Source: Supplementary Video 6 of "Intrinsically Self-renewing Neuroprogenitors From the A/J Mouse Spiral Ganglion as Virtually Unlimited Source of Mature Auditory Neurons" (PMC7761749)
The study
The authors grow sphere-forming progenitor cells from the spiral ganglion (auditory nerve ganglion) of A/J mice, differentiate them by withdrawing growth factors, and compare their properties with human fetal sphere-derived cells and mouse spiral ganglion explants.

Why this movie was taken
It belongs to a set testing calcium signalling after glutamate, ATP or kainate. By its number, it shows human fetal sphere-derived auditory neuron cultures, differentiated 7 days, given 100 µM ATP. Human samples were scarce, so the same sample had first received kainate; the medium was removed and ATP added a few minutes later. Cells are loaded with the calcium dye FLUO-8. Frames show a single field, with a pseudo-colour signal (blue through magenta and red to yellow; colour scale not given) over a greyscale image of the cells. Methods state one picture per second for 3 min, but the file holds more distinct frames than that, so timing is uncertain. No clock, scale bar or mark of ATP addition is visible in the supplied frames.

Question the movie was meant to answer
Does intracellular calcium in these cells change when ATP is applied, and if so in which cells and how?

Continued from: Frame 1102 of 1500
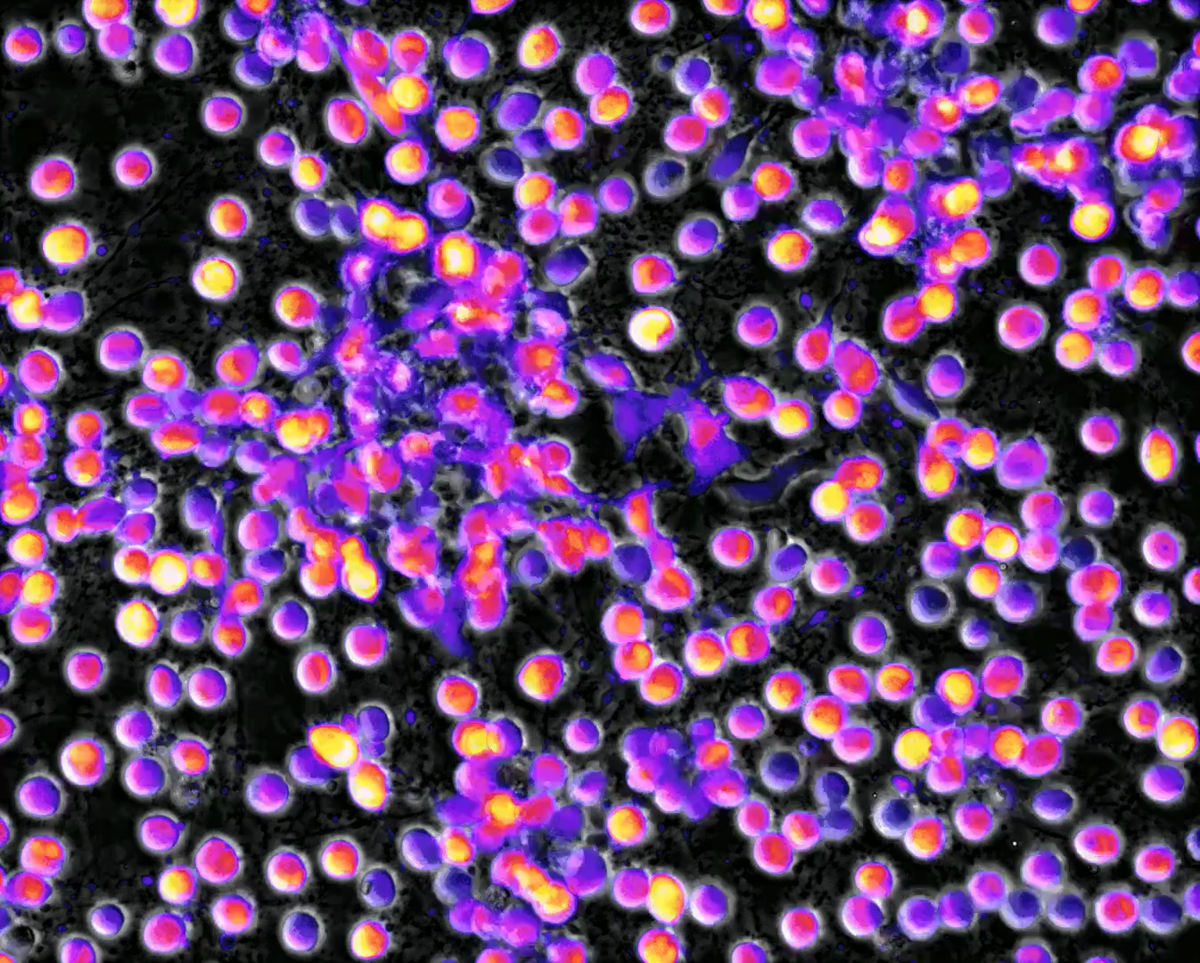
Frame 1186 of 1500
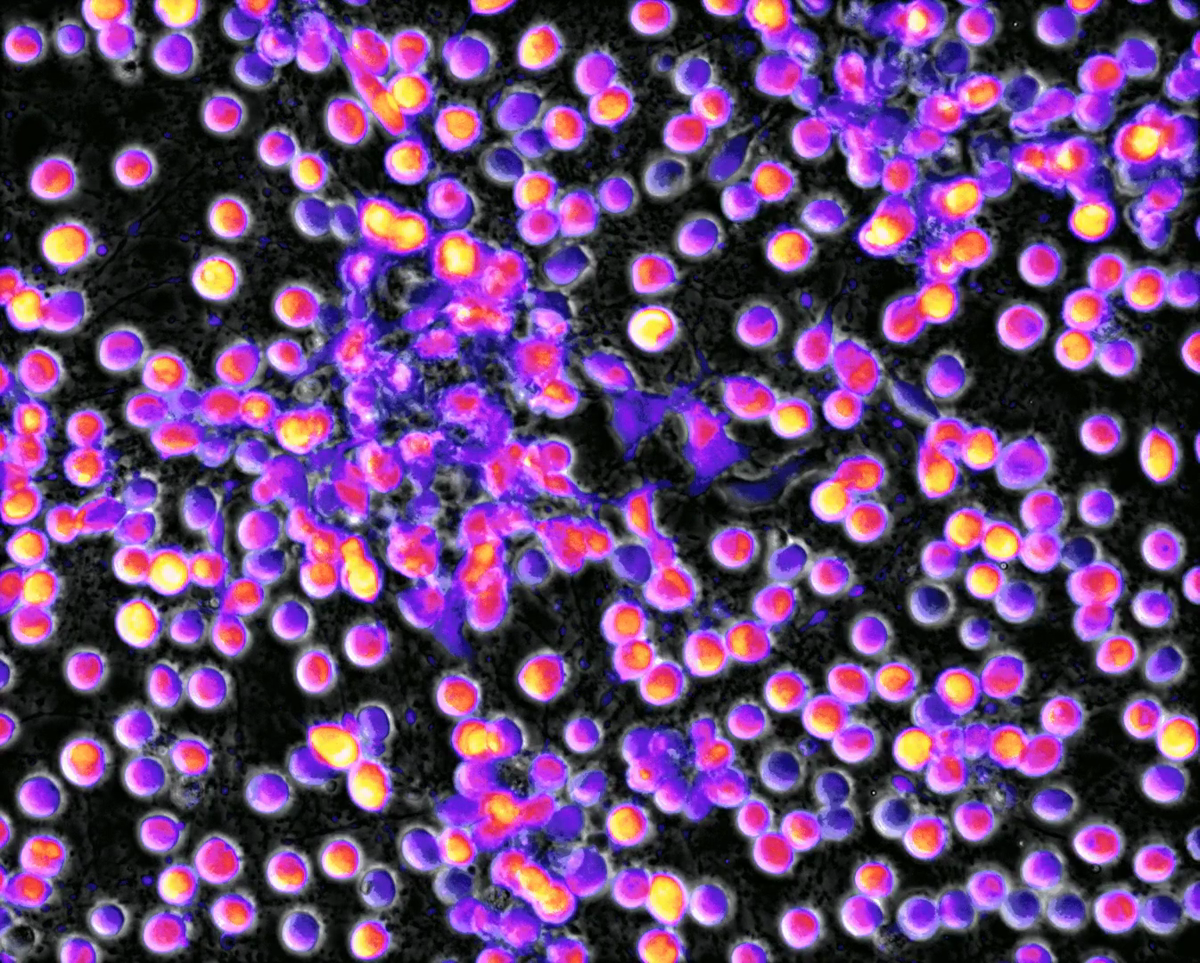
The culture stops gaining: nearly every cell dims slightly in a single step, the dim and the bright, on both sides of the field and inside the clump to the same degree as outside. So uniform a fall, just after the greyscale image darkened, is probably a change in illumination or focus rather than calcium removal starting everywhere at once.

Beyond that shared dip, some clump cells lose distinctly more FLUO-8 signal: the right-edge cell, the interior cell, the late-joining group higher in the clump and the cell beside the elongated one at its lower edge. In these, entry or store release may be waning, through receptor desensitisation or ATP breakdown, so that plasma-membrane export and SERCA uptake lower cytosolic calcium. The flattened cell and the spindle-shaped cell change little. The bright pair at the top of the clump also looks unchanged, but it sits at the end of the scale, where a moderate loss would not show.

The average rise has therefore ended, yet most cells remain far above where they began.

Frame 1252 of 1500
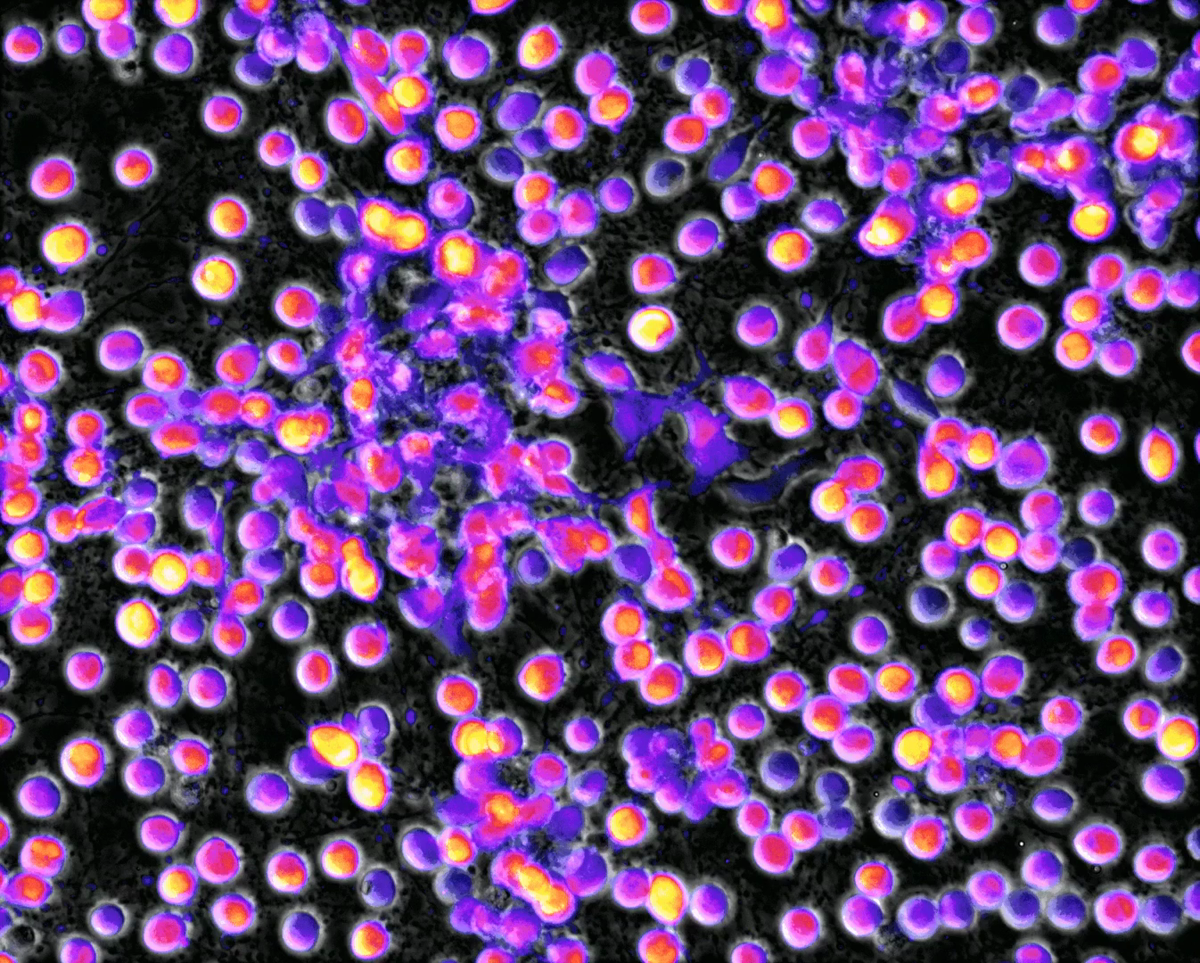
Individual cells still raise calcium sharply, although gains and losses are now evenly matched over the culture. The main newcomer is a small cell at the clump's left edge. It stays only slightly raised for nearly the whole interval, then its FLUO-8 signal jumps to high at the very end, and the cells touching it do not follow. An isolated rounded cell far from the clump, toward the right, also climbs in both renewals of the picture, as do a few rounded cells on the opposite side. So recruitment has not ended.

ATP reaching the left-edge cell only now is less likely at an exposed margin than deep in packed tissue. Slow loading up to a threshold for IP3- and calcium-induced store release, or spontaneous activity unrelated to ATP, seems more plausible, but both are guesses.

The spindle-shaped cell near the top now loses some of its signal, which fits a later response entering recovery. The group higher in the clump and the brighter flattened cell fade too, while the interior cell has stopped falling. The pair at the top stays high.

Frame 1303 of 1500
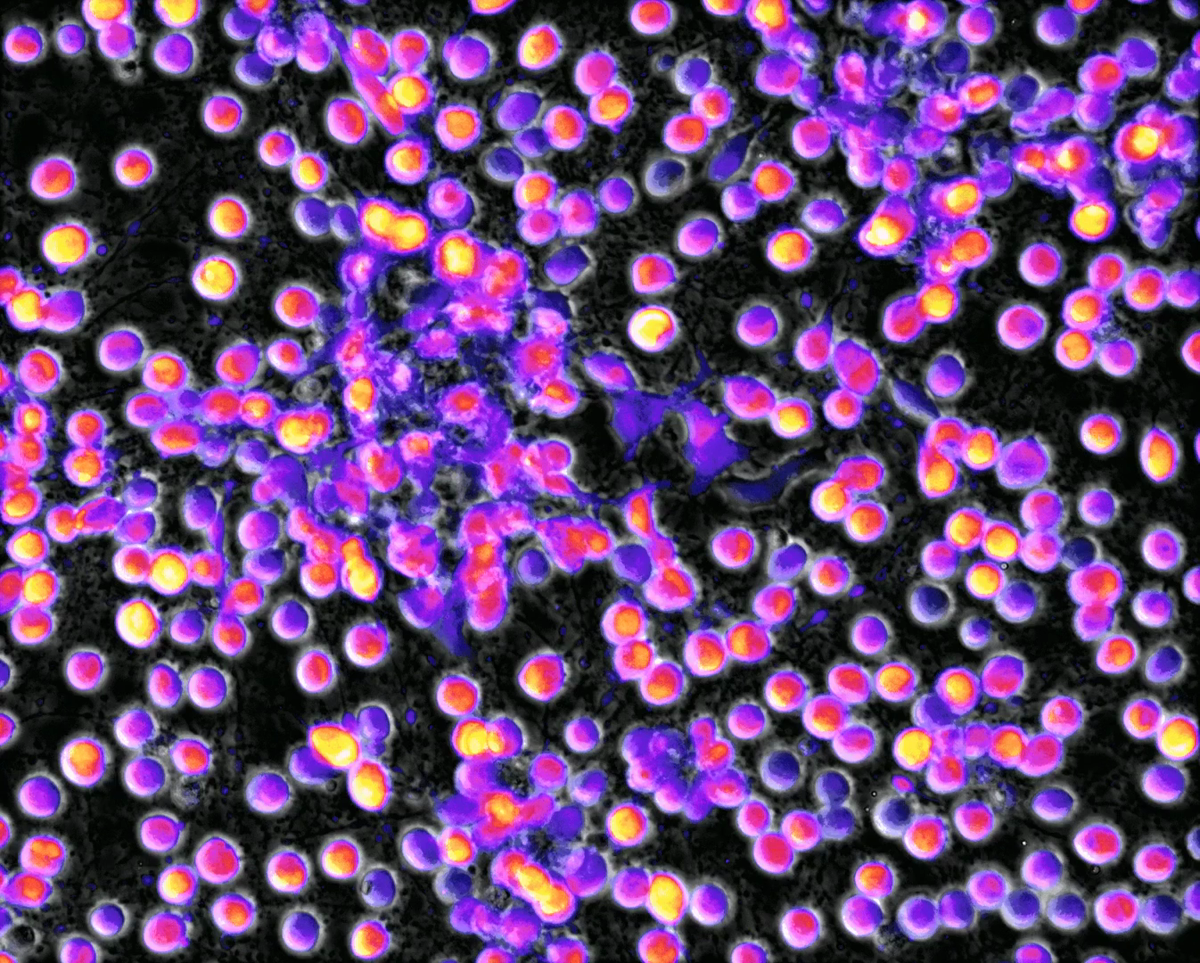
The culture as a whole is nearly steady, with a few cells still moving in opposite directions. The cell at the central clump's left edge keeps, and slightly extends, the high calcium it had just gained. Its FLUO-8 signal does not fall back, so a brief spontaneous spike looks less likely than continued entry, or store release followed by store-operated entry, although this rests on one new picture. The cells touching it remain unchanged. The isolated rounded cell toward the right climbs another step, and the interior cell of the clump, which had been recovering, brightens again.

That second rise suggests renewed entry or store release in a cell that can also clear calcium; overlap with cells above or below could contribute. The group higher in the clump, the spindle-shaped cell near the top and the flattened cell dim further, in line with slow calcium removal. The bright pair and most isolated rounded cells hold their levels. Entry and removal are probably nearly balanced in most cells, with each outlier following its own course.

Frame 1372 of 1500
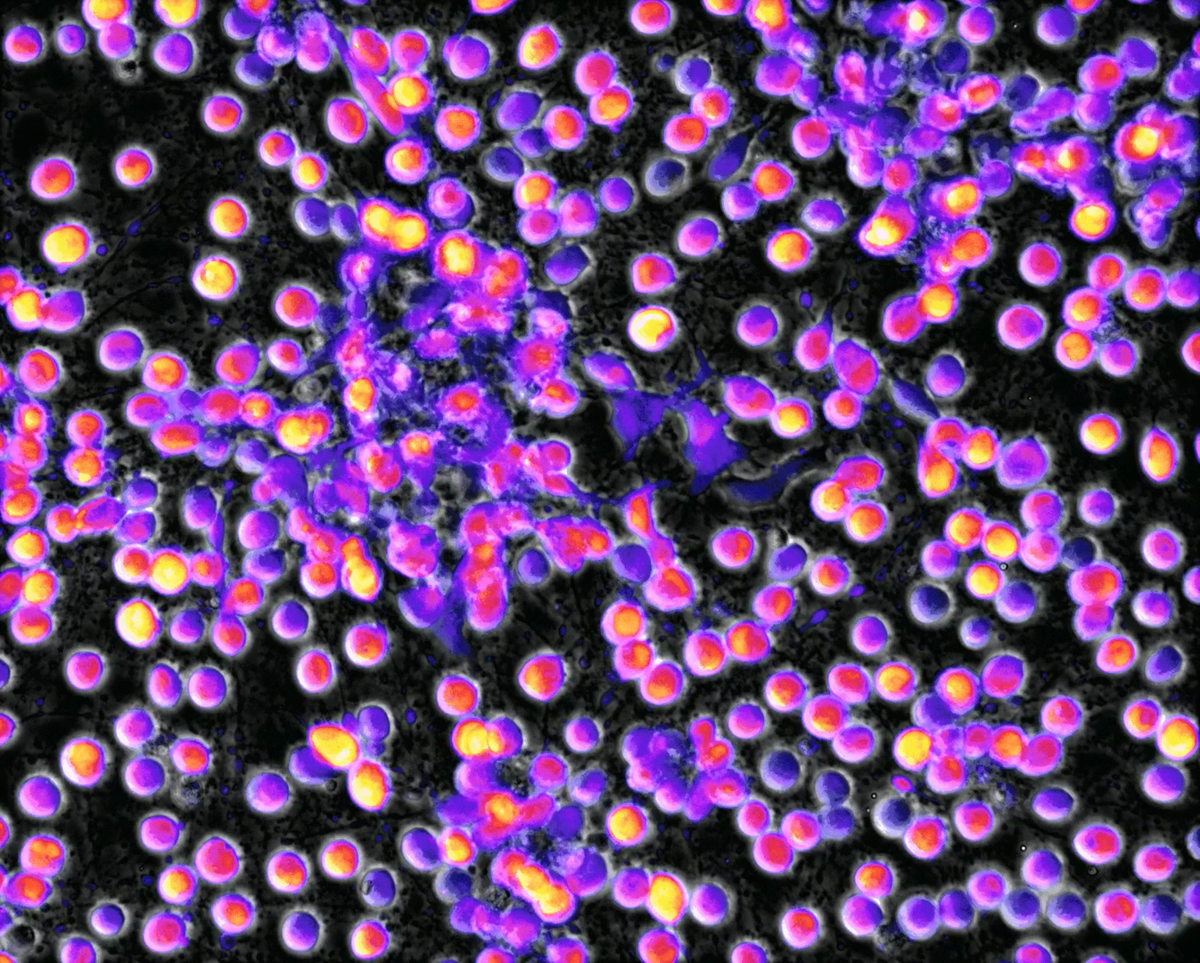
The culture stays close to steady on average, with calcium entry and removal nearly balanced in most cells. The cell at the central clump's left edge still holds its high FLUO-8 signal over another renewal of the picture, which makes a brief spike less likely still and fits continued entry through P2X or store-operated channels, or slow removal. Its neighbours remain unchanged.

Two cells continue to rise. The isolated rounded cell toward the right climbs again, and a small cell in the lower half of the clump brightens clearly at its centre. The interior cell keeps its renewed gain. In contrast, the spindle-shaped cell near the top, the flattened cell and the group higher in the clump fade further, consistent with gradual recovery. The right-edge cell falls slightly and the bright pair holds.

Early responders have therefore not all returned to baseline. They may be settling at a raised level because some ATP remains or because kainate left them stressed; without a washout, these cannot be separated.

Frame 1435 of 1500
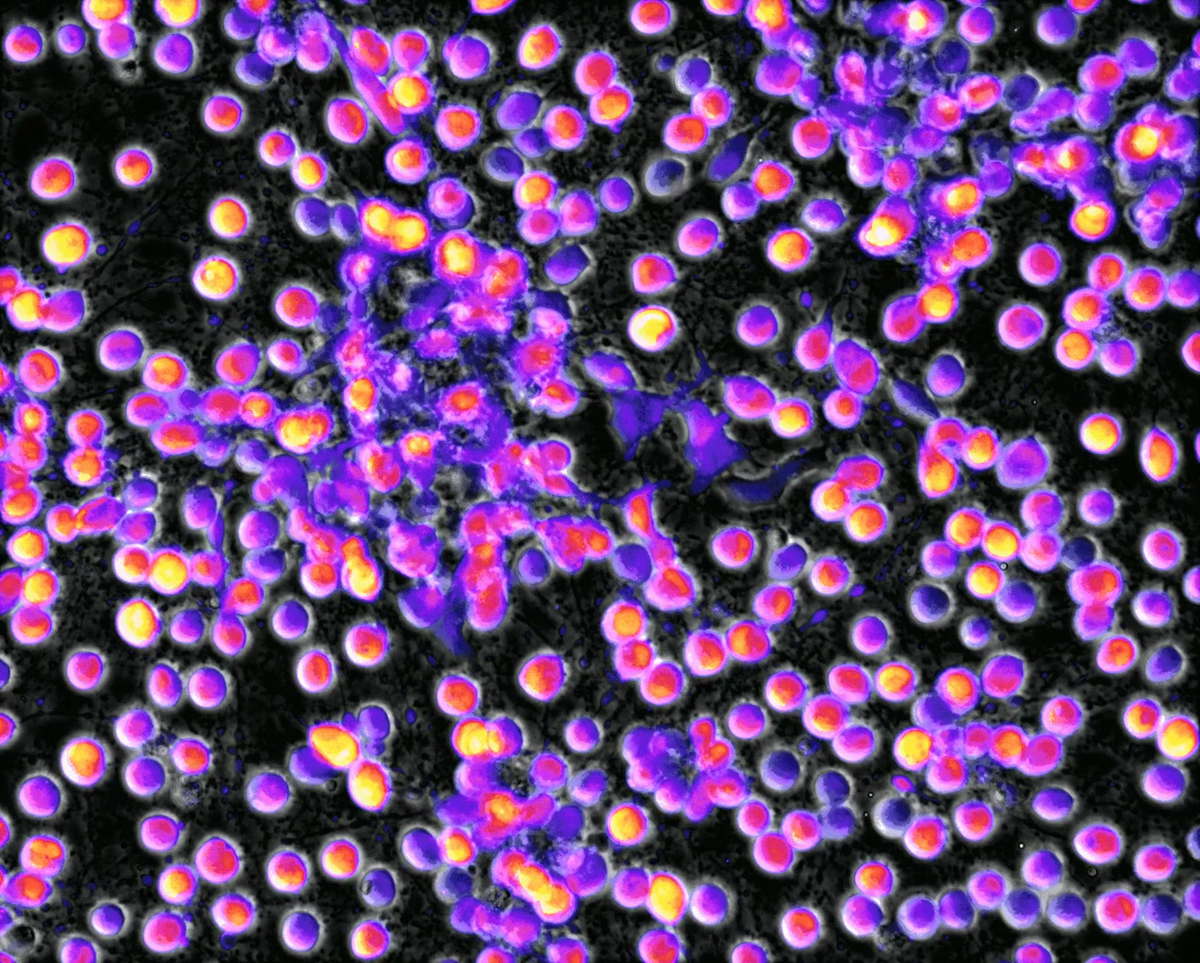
The culture is holding steady overall, with calcium entry and removal close to balance in most cells and only slow residual changes. In the central clump, the left-edge cell still keeps its high FLUO-8 signal, and its neighbours remain unchanged. The small cell in the lower half of the clump and the isolated rounded cell toward the right gain a little more, each continuing a climb already under way, and both are now high. The interior cell stays raised after its second rise. The right-edge cell remains moderately raised, the bright pair stays high, and the spindle-shaped cell near the top fades slightly further.

The early responders' decline has thus nearly stopped above their resting level, which supports a new balance rather than full recovery. Residual ATP, store-operated entry or lasting kainate stress could each maintain it. Late gains in single cells argue against rapid bleaching or dye leak across the field now, though earlier dye loss in the cells that faded cannot be excluded.

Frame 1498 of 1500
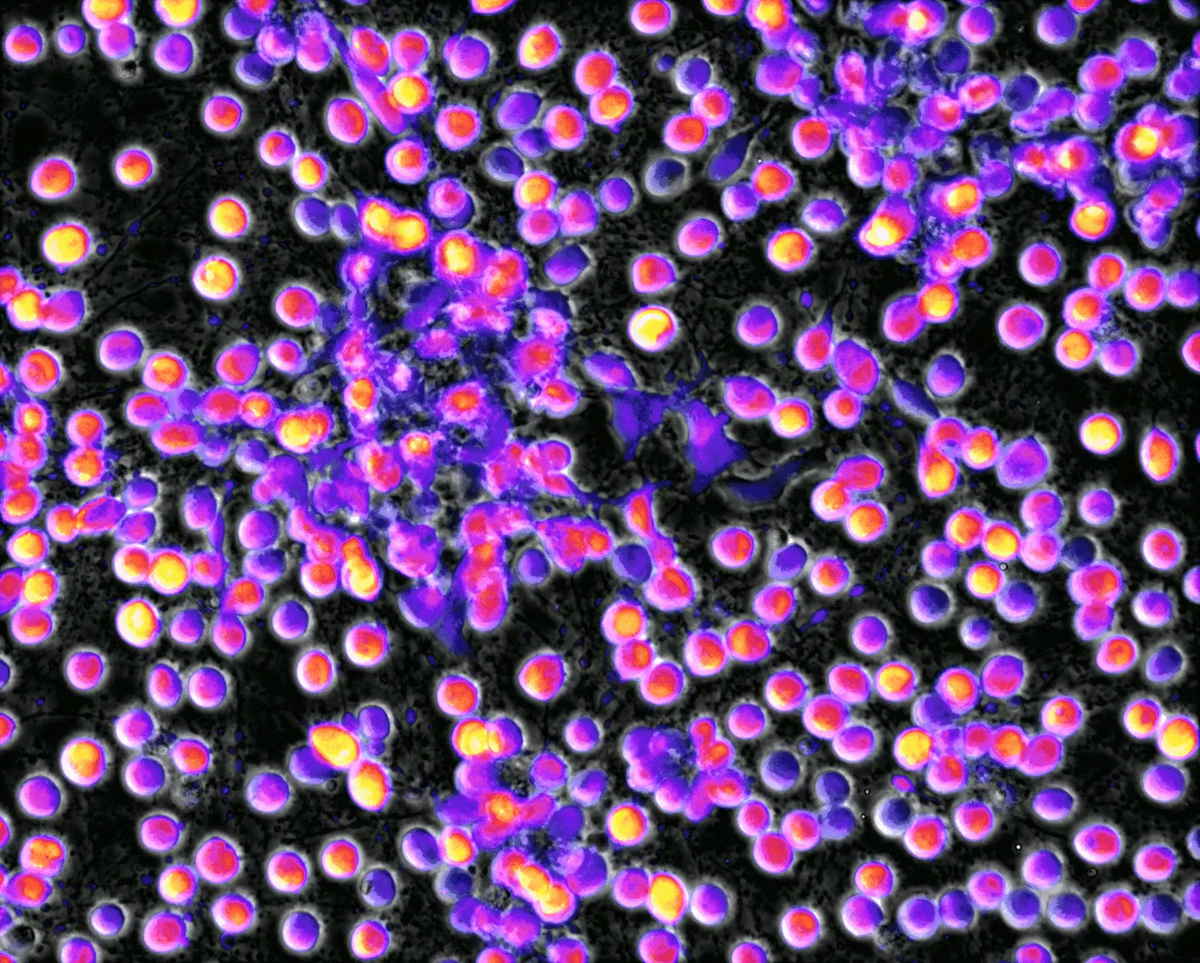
The culture ends the recording in near-balance between calcium entry and removal, although single cells still change. A rounded cell in the loose cluster at lower right raises its FLUO-8 signal sharply at the last renewal of the picture, and a few isolated cells gain slightly. The central clump's left-edge cell dips a little but stays high. The bright pair stays high, the right-edge cell remains moderately raised, and the spindle-shaped and flattened cells hold their levels. The early responders' incomplete recovery has therefore lasted to the end, which fits continued low entry, through P2X or store-operated channels, matched by pumps and exchangers.

Over the whole movie nearly nine in ten cells, rounded, clumped, spindle-shaped and flattened, ended clearly above their starting signal, mostly by a slow climb and at different times; only some partly recovered and a few stayed dim throughout. ATP is a plausible cause but not a proven one: its addition is unmarked, kainate came first, and the rise was gradual and under way almost from the start. Vehicle and purinergic-blocker controls would be needed to decide.

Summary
Cytosolic calcium reflects entry and store release balanced against plasma-membrane export and SERCA uptake. At frame 1 most cells give low FLUO-8 signal. Nearly the whole population then climbs gradually: about two thirds of 285 measured cells are clearly higher by frame 436, and about nine in ten by the end. The climb steepens smoothly, is fastest around frames 500-800 and levels off near frame 1100. Rounded cells on the loose-cluster side tend to start first, the central clump and flattened cells join from about frame 500, and a spindle-shaped cell follows around frames 1030-1150. Some clump cells, the flattened cell and the spindle-shaped cell then partly recover, while most rounded cells stay high. Single cells are still being recruited to the end. Lasting entry through P2X or store-operated channels is plausible, but the movie does not identify it.

The file is 30 pictures, each held for 50 frames, so abrupt jumps and exact synchrony cannot be read from it, and elapsed seconds are unknown. A small step down in nearly every cell near frame 1151 follows a darkening of the greyscale image and is probably not biological.

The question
Partly. FLUO-8 signal clearly changes in most cells: compare frames 1, 436, 751 and 1186. Rounded, clumped, flattened and spindle-shaped cells rise; about 7% of cells barely change, and the initially brightest cell falls. Rises are staggered, often slow and commonly sustained.

The rise is compatible with ATP but does not prove it. Addition is unmarked, kainate came first, there is no flat baseline or distinct onset, and no vehicle or blocker control. In the human movie labelled glutamate (Video 5) most cells also climb steadily from near the first frames without falling back, so a slow climb is not peculiar to the ATP recording. The mouse ATP movies look different: sphere-derived cells (Video 3) hold a baseline, rise and then fall, and the explant (Video 8) rises and partly decays. Shape cannot separate neurons from glia, and the uncalibrated scale gives no calcium concentrations.

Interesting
One side of the field tends to reach half its rise earlier (around frame 550) than the other (around 700-750), and levels off earlier. ATP or another agent spreading through the medium could do this, but position explains only about a tenth of the variation and neighbours differ widely. I am confident of the trend, not its cause. Marked addition by perfusion from a known side would test it.

The flattened cell rises from about frame 600, stays highest near 750-1000 and slowly declines, whereas many rounded cells climb without recovery. Cell types may differ in receptors or calcium removal. Calibrated imaging with P2X and P2Y blockers, then neuronal and glial staining of the same cells, would test this.

The clump's interior cell peaks near frames 800-900, is lowest near 1200-1250 and rises again by 1350, staying up to the end. Renewed store release or entry could explain this, though overlap with nearby cells could contribute. Faster confocal imaging with SERCA inhibition or calcium-free medium would test it.

The initially brightest cell dims throughout, while its touching neighbour is near the top of the scale by frame 951. It may be clearing a kainate load or leaking dye from a damaged membrane; I cannot choose. A ratiometric dye, viability stain and ionomycin at the end would separate these.

